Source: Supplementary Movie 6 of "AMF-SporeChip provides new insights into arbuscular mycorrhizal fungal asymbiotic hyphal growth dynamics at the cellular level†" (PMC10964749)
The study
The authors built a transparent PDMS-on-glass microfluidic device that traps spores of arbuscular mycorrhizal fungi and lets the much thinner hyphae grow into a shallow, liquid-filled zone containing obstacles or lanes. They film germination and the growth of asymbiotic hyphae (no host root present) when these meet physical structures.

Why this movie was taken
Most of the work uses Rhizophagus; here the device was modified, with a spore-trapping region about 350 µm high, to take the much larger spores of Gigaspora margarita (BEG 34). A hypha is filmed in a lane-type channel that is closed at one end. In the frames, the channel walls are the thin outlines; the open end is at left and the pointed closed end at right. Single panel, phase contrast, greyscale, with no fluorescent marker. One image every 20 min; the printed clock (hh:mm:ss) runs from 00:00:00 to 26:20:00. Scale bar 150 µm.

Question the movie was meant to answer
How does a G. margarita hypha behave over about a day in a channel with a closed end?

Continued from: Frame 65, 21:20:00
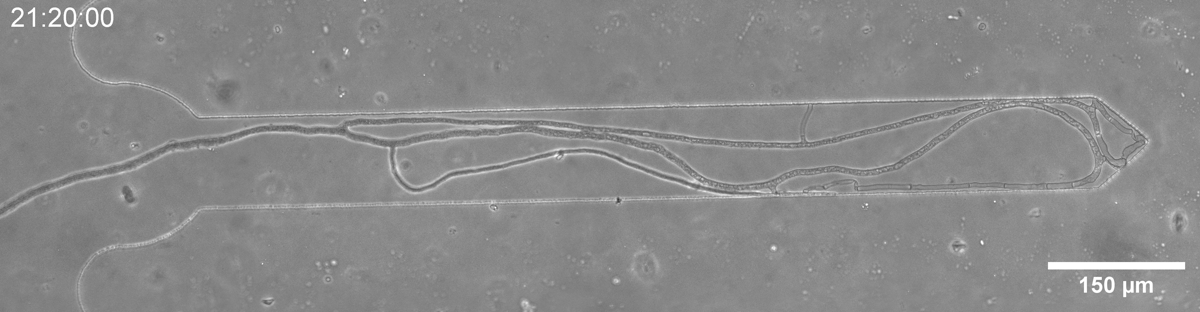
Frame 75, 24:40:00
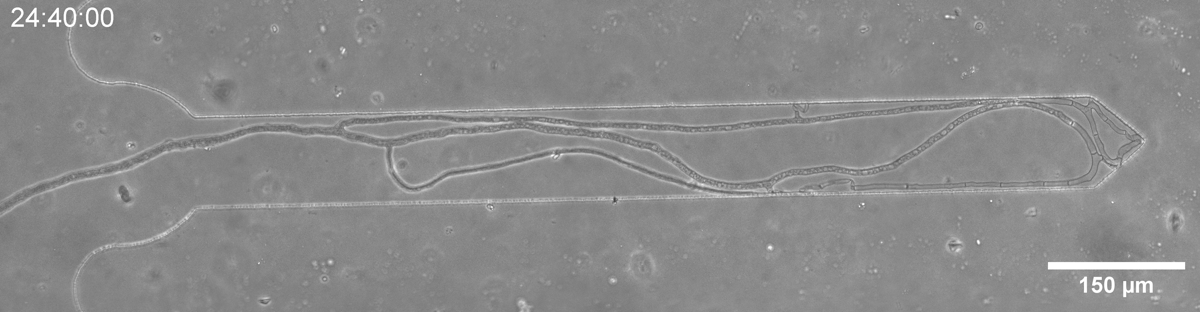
The mid-lane lateral, emptied of cytoplasm, fails as a prop. Between 21:40 and 22:00 its pale tube folds sharply into a zigzag, and the entrance branch springs about 20 µm back toward the side wall. It settles perhaps another 3 µm by 22:20, then stays put. This is the second such collapse, and it strengthens the case that the lifted hyphae stored elastic load rather than setting in their bent shape. Wall stiffness alone held the tube for two hours or more after it turned pale, so loss of turgor probably weakened it without causing immediate failure. A short basal stub stays straight behind its septum, probably still turgid.

The fungus also abandons the closed end. The U-turn empties between 21:20 and 22:00 and a cross-wall forms just beyond its branch point; by 22:20 the entrance branch has cleared past its corner to another. At 24:00 both hyphae retreat again within one 20-minute interval, by about 40 µm in the parent and 60 µm in the entrance branch. They share one trunk, so a common cytoplasm or pressure could pace them together, though this is a guess.

The lane-entrance lateral adds only some 7 µm and halts by 21:40 under the old leader's emptied end, leaving no growing tip visible. No new branch appears. Further back, both hyphae and the trunk remain densely granular.

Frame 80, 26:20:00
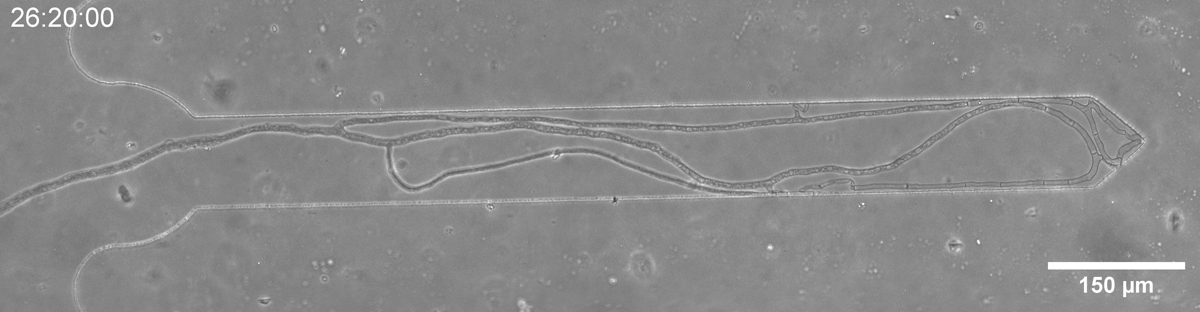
The fungus keeps withdrawing from the dead end over the last 100 minutes. Between 25:40 and 26:00 the granular contents retreat again in both long hyphae at once, by roughly 35–40 µm in the parent and 55 µm in the entrance branch, and new cross-walls mark the fronts on the arch. This repeats the joint step of two hours earlier, which supports a shared control, although chance cannot be excluded with two events. The last lateral is being abandoned too: a cross-wall appears about 30 µm behind its stopped tip by 25:20–25:40, and the tube just behind that wall has probably cleared as well by 26:20. No new branch appears, and the tubes themselves keep their places.

In the trunk outside the lane, the granules rearrange from one image to the next while its outline stays fixed. That fits organelles and droplets streaming through living cytoplasm, although 20-minute sampling cannot give direction or speed. The retreat is therefore not death of the hypha, and growth may simply be going on elsewhere, beyond the field.

Over the day, the dead end did not stop the fungus at first contact. Apices slid and turned, several became pinned, new laterals opened behind them, and in the end failed tubes lost cytoplasm in steps sealed by septa. No tip is seen leaving through the open end. The granular trunk probably retains resources for later branching.

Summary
A *G. margarita* hypha extends at its apex, where turgor stretches newly secreted wall, while one continuous cytoplasm probably supplies every tip. The first apex met the oblique end wall by 00:40, slid through the corner and had reversed by 01:40, growing at about 1–2 µm per minute. From 02:00–02:40 two laterals joined it: one at the U-turn, soon trapped in the pointed end, and one near the lane entrance, which grew at about 2 µm per minute until it too was trapped there by about 11:00. The old leader stalled after 06:00.

Further laterals followed. Two were pinned and lifted the hyphae bearing them (from about 07:00 and 16:00); another, from 14:00, slid along its wall and under the parent, then stopped by 21:40. Cytoplasm left the failed tubes in steps. The old leader was cut off by a series of cross-walls from about 08:20, spaced mostly 35–55 µm apart and laid down roughly every two hours; the other trapped tubes, the U-turn and the entrance branch followed, with joint retreats at 24:00 and 26:00. Emptied props folded at about 13:40 and 22:00. Granules in the trunk still rearranged at 26:20.

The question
The movie largely answers this for one hypha. The dead end did not stop growth at first contact. The apex turned back (00:40–01:40), new laterals opened behind it (02:40, 08:40, 14:00, 16:00), tips became trapped where the walls converged (03:40, 12:20), and cytoplasm withdrew stepwise from unproductive tubes with septa formed at the retreating fronts (08:20–26:00), until no growing tip was visible in the lane. No tip was seen leaving through the open end.

It cannot show that confinement caused the branching or retraction, because there is no open-lane control and only one hypha. Sensing and mechanical deflection also remain unseparated, and the spore and the rest of the mycelium are out of view.

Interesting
First, pinned laterals lifted their own parent hyphae, which sprang back when the emptied props folded. Stiffened hyphae may therefore store elastic load, with turgor helping the prop resist it. I am fairly confident of the mechanics, less so of turgor's role. Deflectable pillars, osmotic shifts or laser puncture of a prop could test this.

Second, retraction was stepped and seemed paced: a retreat and a new septum about every two hours in the old leader, and later in two hyphae at once. A shared cytoplasm, pressure or internal timer could set this rhythm; the steps are well supported, the cause is a guess. Imaging every minute with a wall stain, and cutting one hypha from the trunk, would test whether the steps stay coupled.

Third, cytoplasm left failed tubes while other laterals grew, suggesting that contents are recycled to productive tips. Transfer is a guess. Lipid or nuclear labels, photoactivated in a retreating tube, could be followed. Several laterals also arose on the convex side of bends; mapping branches against curvature in many hyphae would show whether that is more than chance.

